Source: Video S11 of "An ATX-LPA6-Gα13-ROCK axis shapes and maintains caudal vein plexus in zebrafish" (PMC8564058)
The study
The authors use zebrafish mutants and inhibitors to ask what autotaxin (ATX), a secreted enzyme that makes the lipid lysophosphatidic acid (LPA), and LPA receptors do in the caudal vein plexus (CVP), a network of fine veins in the embryo's tail region.

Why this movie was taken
ATX inhibitor ONO-8430506 was given to wild-type embryos at 36 h post fertilization (hpf), and reduced blood flow is itself reported to affect the CVP, so flow was filmed as a check. This movie shows an embryo before inhibitor; its partner was filmed 20 min after. Single panel, transmitted light, one whole embryo from the side, head left, tail right. No fluorescent marker is visible. About 36 hpf is inferred from the text. Frame interval, playback speed and scale are not given; no clock or scale bar is visible in the frames shown.

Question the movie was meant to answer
What is blood flow like in the embryo before the inhibitor, for comparison with flow after it?

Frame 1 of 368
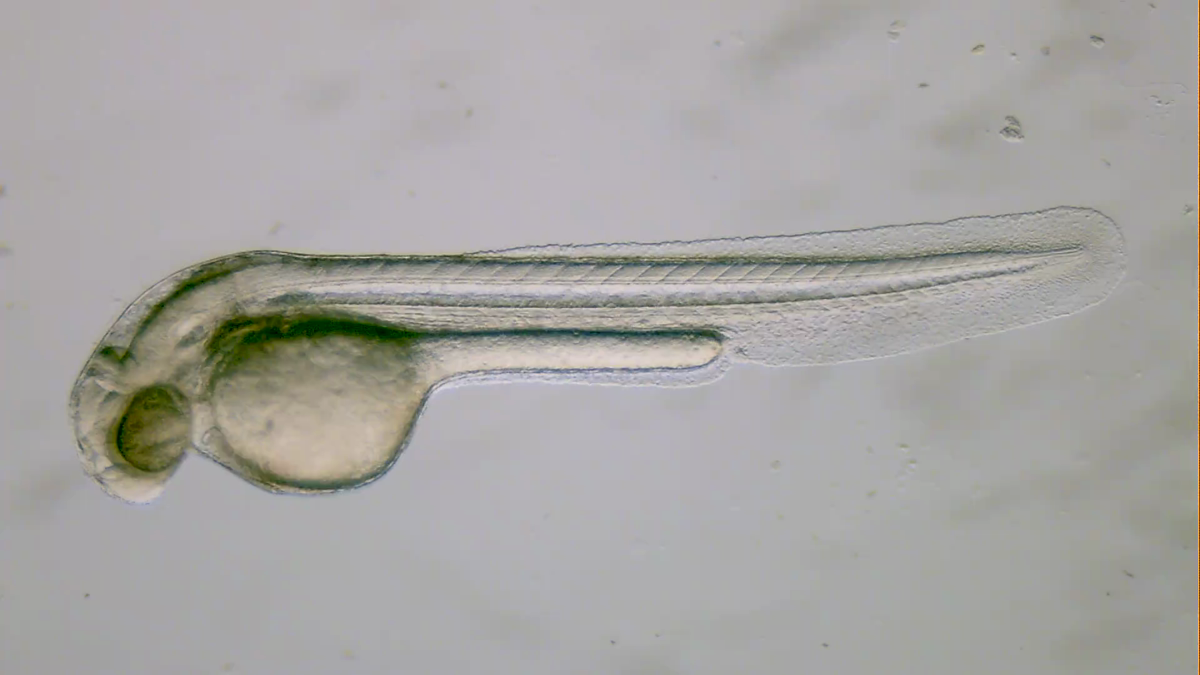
This wild-type embryo, probably about 36 h old, should already have a closed blood circuit, and the movie asks how well that circuit runs before autotaxin is inhibited. In zebrafish of this age, the looping heart, lying between the head and the yolk, pumps red cells into the dorsal aorta beneath the notochord. In the tail the blood turns back into the caudal vein plexus, still being remodelled by endothelial cells, then drains along the cardinal vein and across the yolk to the heart. The embryo does not yet need this flow for oxygen: zebrafish embryos survive several days without circulation (PMC7554775). Flow matters here because it shapes vessels. Autotaxin makes LPA, which signals to cells through its receptors; a drug that slowed the heart could mimic loss of LPA signalling in the vessel wall. This embryo gives the baseline.

The body looks intact: the trunk is straight, the notochord and chevron-shaped muscle segments are orderly, the tail fin fold is thin, and the yolk is full with no obvious swelling around the heart. The pale chamber at the front of the yolk is probably the heart region. Single red cells do not stand out in a still, so heartbeat and flow remain to be judged from movement.

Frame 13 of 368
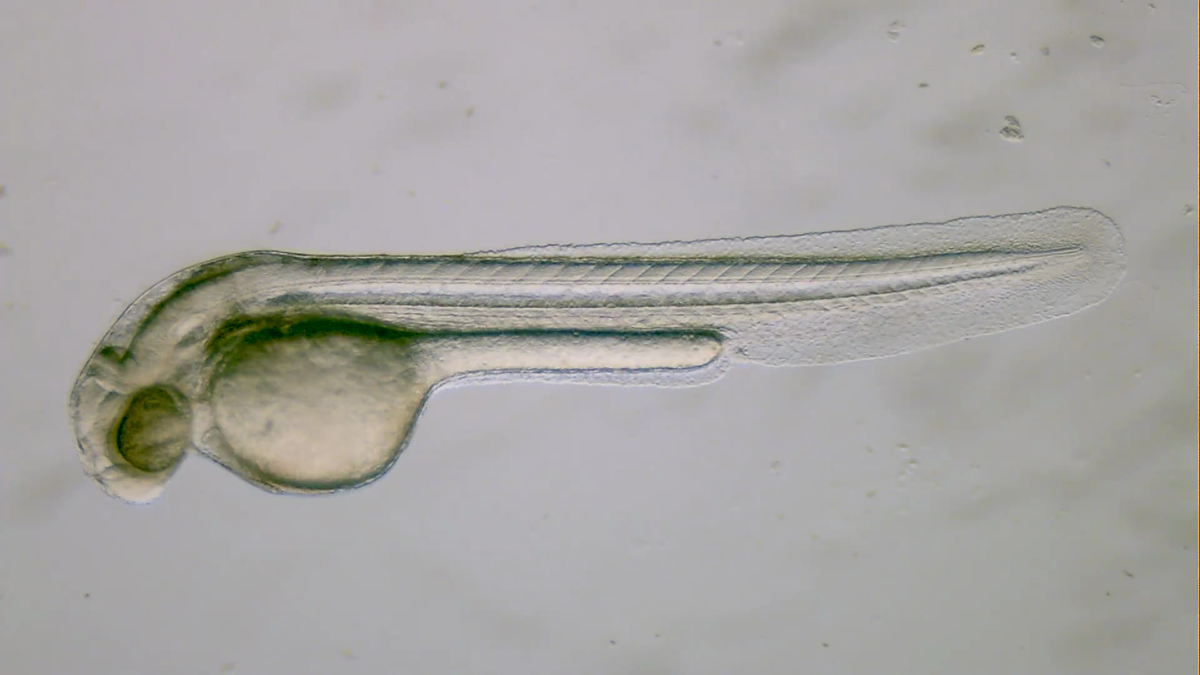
The heart beats and blood is circulating. In the heart region between the eye and the front of the yolk, the dome-shaped chamber is rounded at first, flattens around frame 9 and is rounded again by frame 13, which is about one full beat. At the same time dark flecks move along two lines under the notochord: tailward in the upper one, the dorsal aorta, and headward in the lower one, the cardinal vein. In the tail, flecks also move headward through the plexus below the aorta. These are almost certainly red cells, singly or in small groups, because they follow the vessels in opposite directions while the notochord beside them does not change.

The trunk muscle makes no visible twitch and the tail holds its position, either because the embryo is resting or because it was anaesthetized, which the background does not say. That stillness means the movement along the vessels belongs to the blood and not to the body.

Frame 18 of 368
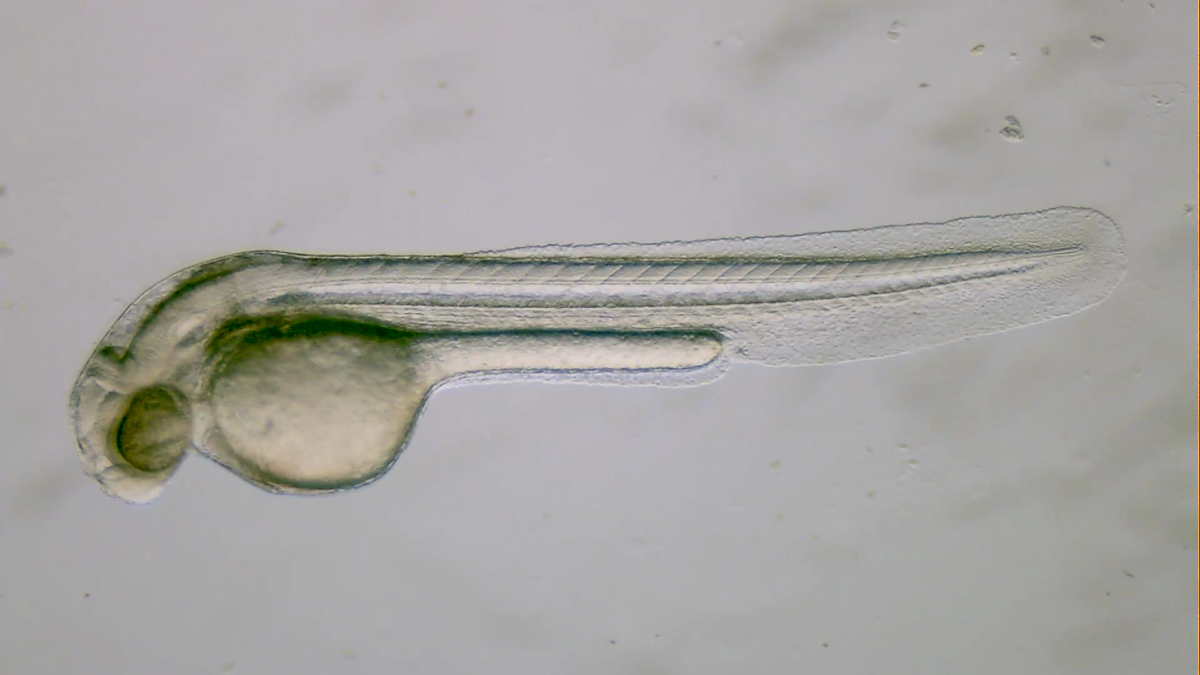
The heart is filling in this short interval. The dome-shaped chamber stays rounded from frame 13 and by frame 18 its interior is darker, as expected if blood is entering; it does not flatten, because five frames cover less than half a beat. Meanwhile red cells in the trunk aorta still travel tailward but lose speed, while those in the plexus keep moving headward. The chamber is probably the ventricle between contractions, with the last push of blood running down in the artery; its identity is inferred from timing, since no chamber marker is present.

The most distinct dark fleck on the yolk stays in place, so it is not a red cell travelling to the heart. It is more likely a cell attached to the yolk surface or a feature of the yolk itself.

The trunk and tail remain still. The eye is only lightly pigmented and dark body pigment cells are not evident, perhaps because melanin was suppressed or the embryo is slightly younger than inferred. Either way, little pigment hides the trunk vessels.

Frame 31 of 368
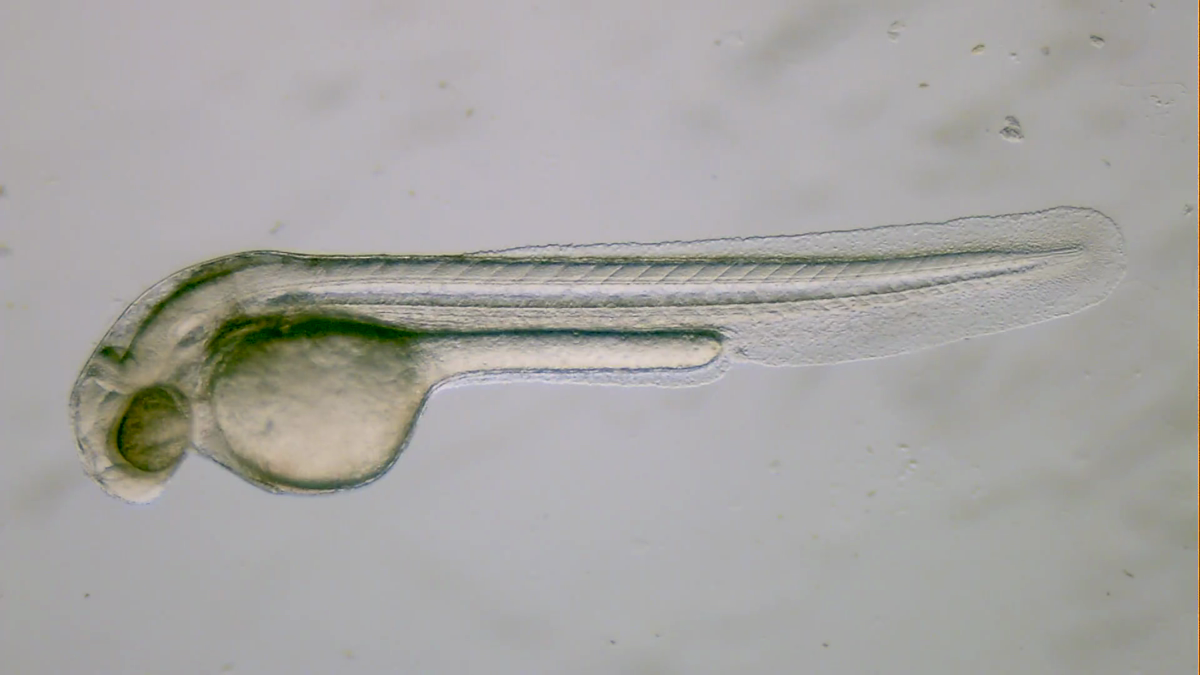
The heart completes another beat: the dome-shaped chamber flattens around frame 20, eleven frames after the previous flattening, then rounds up again and darkens as it refills toward frame 31. The neighbouring yolk margin holds its place, so this is the chamber wall moving and not the embryo.

The same beat drives the artery. In the trunk aorta the red-cell streaks blur out soon after the chamber flattens, reappear further toward the tail and then slow until the next beat. This is the stop-and-go motion expected where ventricular ejection reaches the vessel directly. In the plexus, red cells drift headward more evenly. The dark fleck on the yolk holds its place and the trunk muscle makes no visible twitch.

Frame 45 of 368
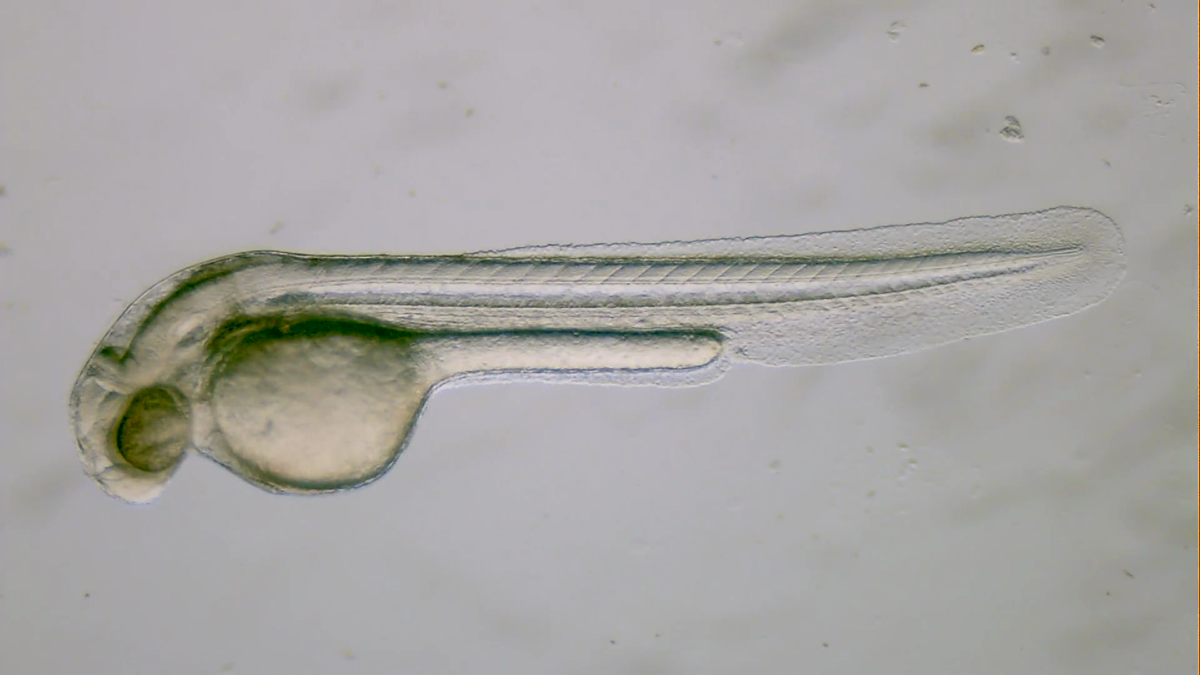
The circulation runs steadily through two more contractions. The dome-shaped chamber flattens around frames 32 and 44, so the beats so far are eleven or twelve frames apart, which is a regular rhythm. Red cells go on moving tailward in the aorta and headward in the plexus and cardinal vein, and along the lower margin of the yolk dark features drift toward the heart. That margin stream is probably blood returning from the body veins to the heart's inlet.

The dark fleck on the yolk stays put and the trunk and tail are still. The lack of obvious swelling around the heart fits this working circulation, but it would be weak evidence alone, because fluid usually builds up over hours or longer. A quick drug effect on pumping, within the 20 minutes before the partner movie, could leave anatomy like this unchanged, so heart and blood movement are the useful comparison.

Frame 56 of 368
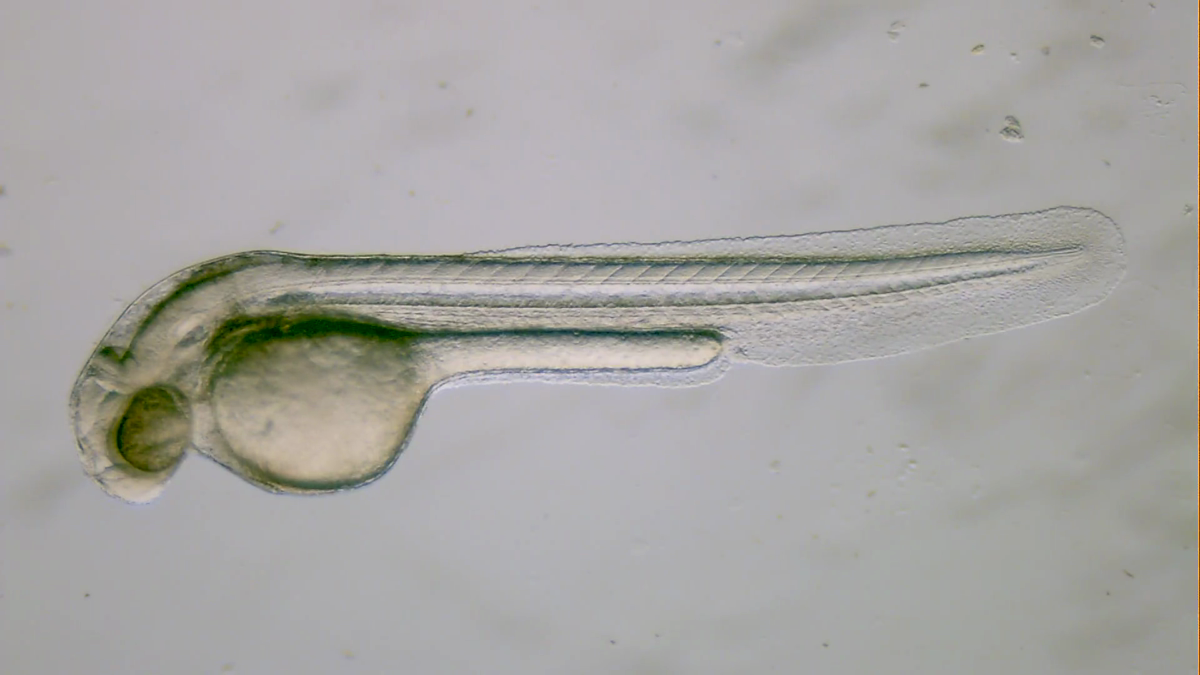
The heart beats once more in these eleven frames: the chamber is rounded from about frame 47, darkens at frames 52-53 as blood enters, and has flattened by frame 55. In other zebrafish of about this age, the heart typically beats around two to three times per second. If this movie plays in real time at an ordinary video rate, which is not stated, eleven or twelve frames per beat would fall in that range.

Blood answers each contraction differently in artery and vein. Aortic red cells surge and then slow almost to rest before the next beat, while cells in the cardinal vein and plexus keep moving headward throughout. The long path through small channels probably smooths the pulse, so the plexus endothelium feels a steadier flow than the aorta does. The dark fleck on the yolk stays in place and the muscle remains still.

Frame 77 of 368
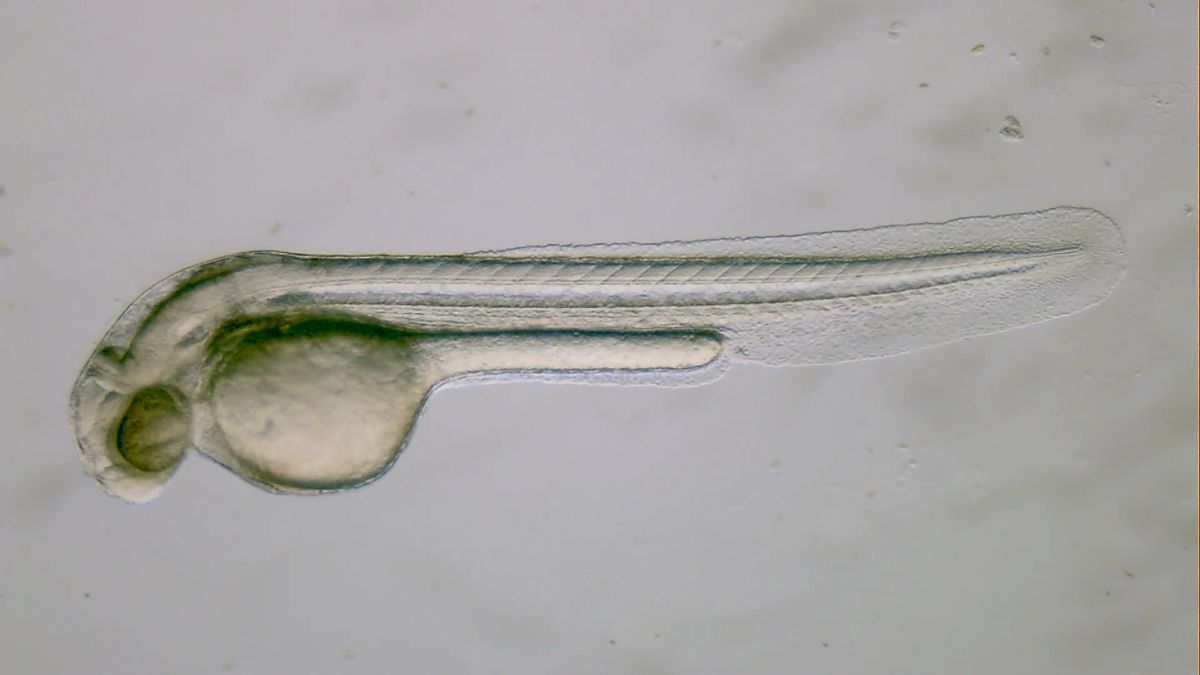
The heart keeps its rhythm, with a flattening around frame 67 and the next one beginning at frame 77. During this beat an unusually dark group of red cells passes along the trunk aorta. It slows near frames 60-68, blurs, and a similar dark group reappears around frames 72-80 about two muscle segments nearer the tail. If it is the same group, that is the distance one heartbeat carries aortic blood at this level.

The cells do not spread evenly through the blood, so the aorta looks busier when a dense group goes by. Brief changes in contrast should therefore not be read as changes in pumping. At the lower yolk margin, a distinct dark feature creeps slowly toward the heart, much more slowly than cells in the aorta, as expected where the returning stream is broad. The dark fleck on the yolk stays put and the muscle remains still.

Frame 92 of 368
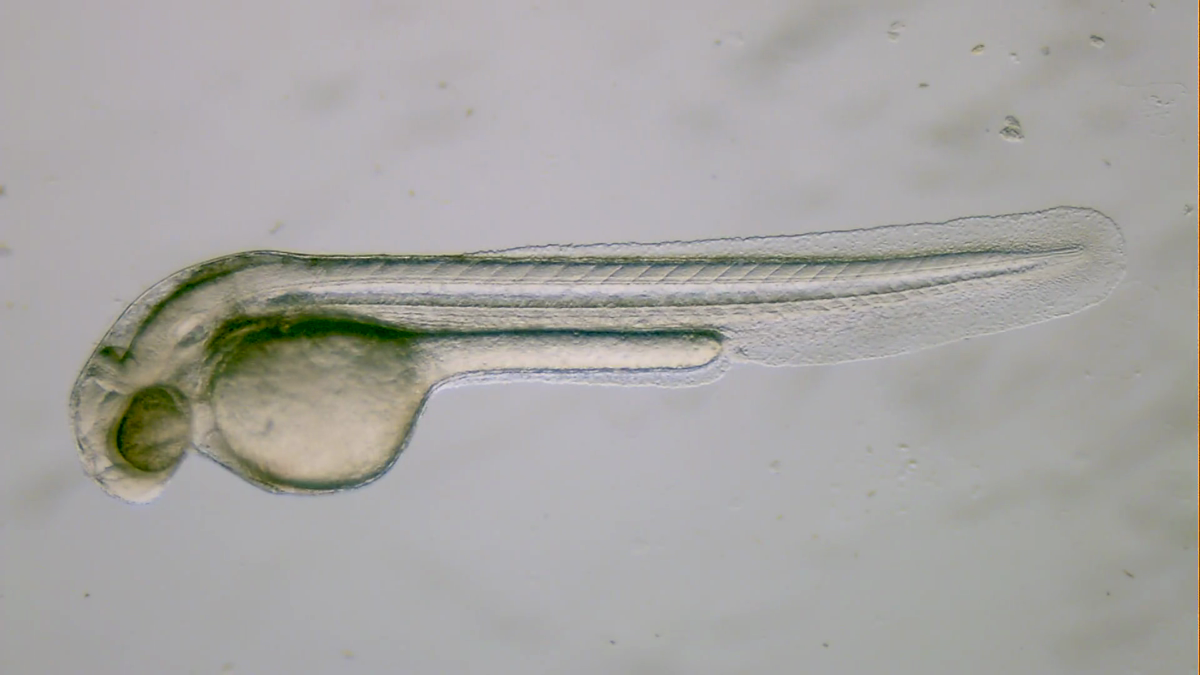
The heart contracts twice in this interval, the chamber flattening around frames 78 and 89, so the rhythm is unchanged. Red cells continue tailward in the aorta and headward in the plexus and cardinal vein.

The blood crossing the lower yolk margin is now easy to follow, with dark streaks drifting toward the heart. In zebrafish of about this age, venous blood reaches the heart as a broad stream over the yolk. Here the stream moves fastest just after the chamber flattens and slowest shortly before it. If the chamber is the ventricle, that timing fits an atrium that takes in blood while the ventricle contracts and resists inflow when it contracts itself. The two chambers are not resolved separately, so this remains an inference from timing. The dark fleck on the yolk holds its place and the trunk and tail are still.

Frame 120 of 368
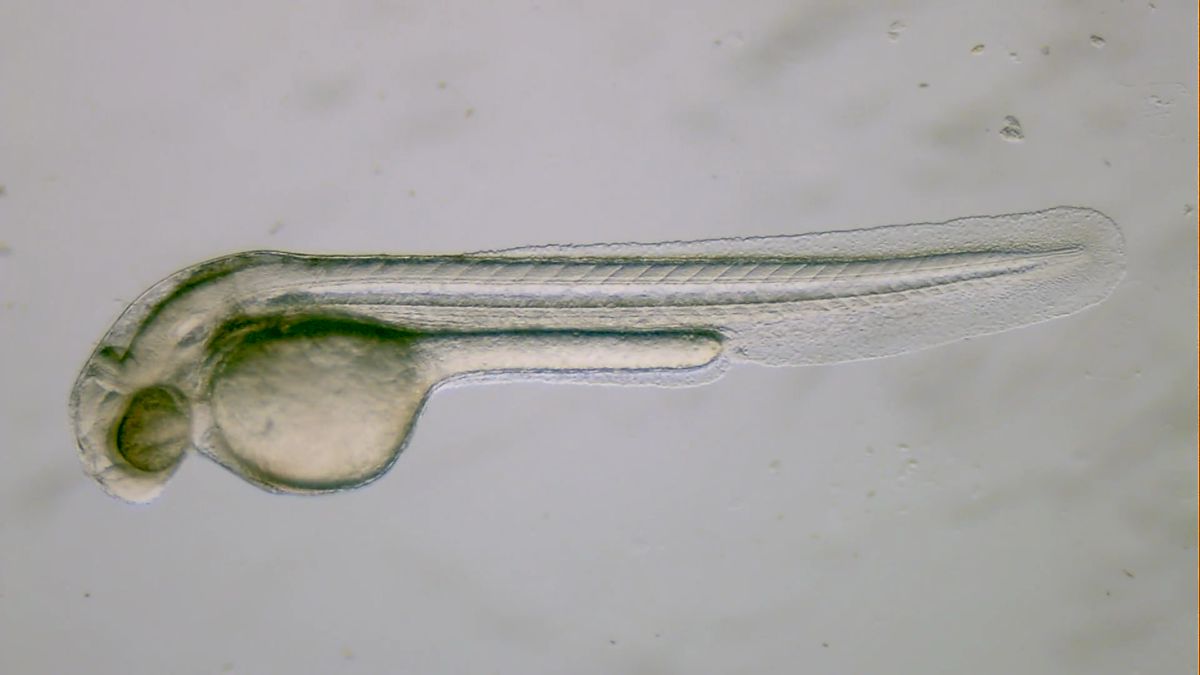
The circulation stays steady over this longer interval. The chamber flattens around frames 101 and 113, still eleven or twelve frames apart, and blood keeps moving in the same direction in every vessel that can be followed. If the movie plays in real time at an ordinary video rate, which is not stated, 28 frames would cover about one second and the two to three beats seen here would match the rate usual at this age.

The dark fleck on the yolk again holds its place. That argues against a cell carried in the bloodstream, but not against a crawling cell such as a macrophage: in other zebrafish these typically move only micrometres per minute, too slowly to show in a few seconds. The trunk and tail muscle remain still.

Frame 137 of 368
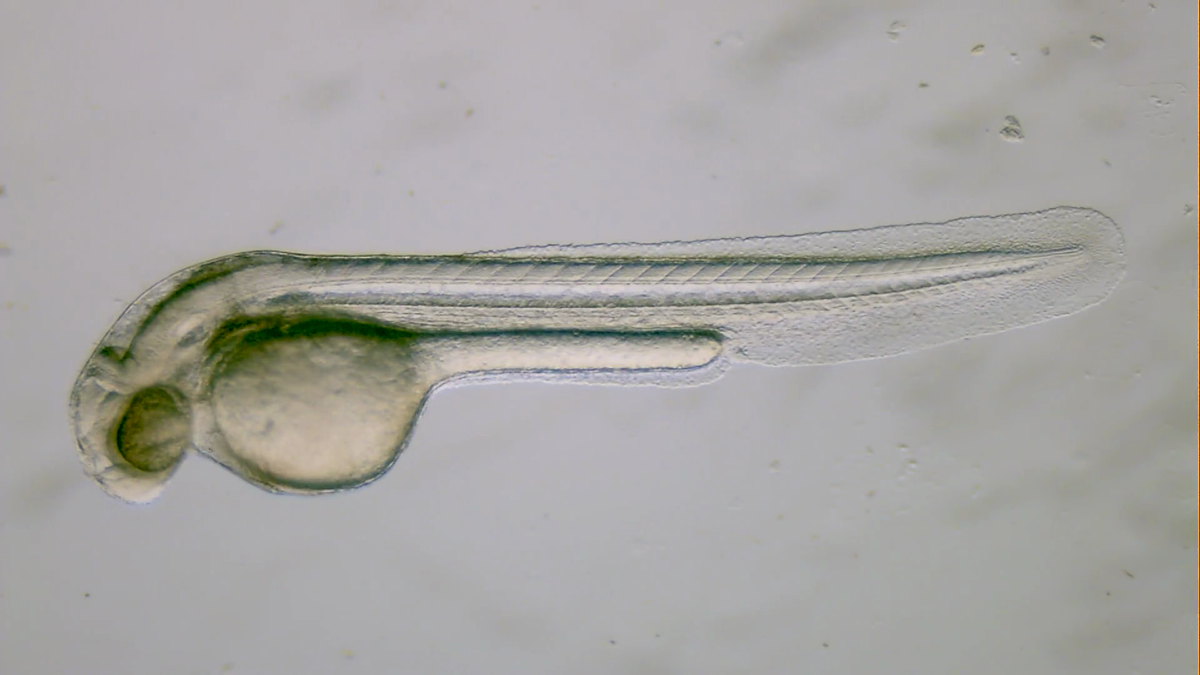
Blood is flowing through the caudal vein plexus itself, the vessel bed the study is about. In the tail behind the end of the yolk extension, red cells pass headward through at least two linked channels below the aorta, which split around a small island of tissue and rejoin before draining into the cardinal vein. Cells here advance by roughly one muscle-segment length per heartbeat, more slowly than in the aorta. The heart contracts around frames 124 and 136, on its usual rhythm.

The split channels match what is known of this stage: at 36 h the ventral vessels of the plexus have lumens and form loops, about eight per embryo, many of which later disappear (PMC8318303). In other zebrafish, flow affects such remodelling partly through the shear force that endothelial cells sense, so the walls of this plexus are already receiving that signal before the inhibitor. The dark fleck on the yolk and the trunk muscle do not move.

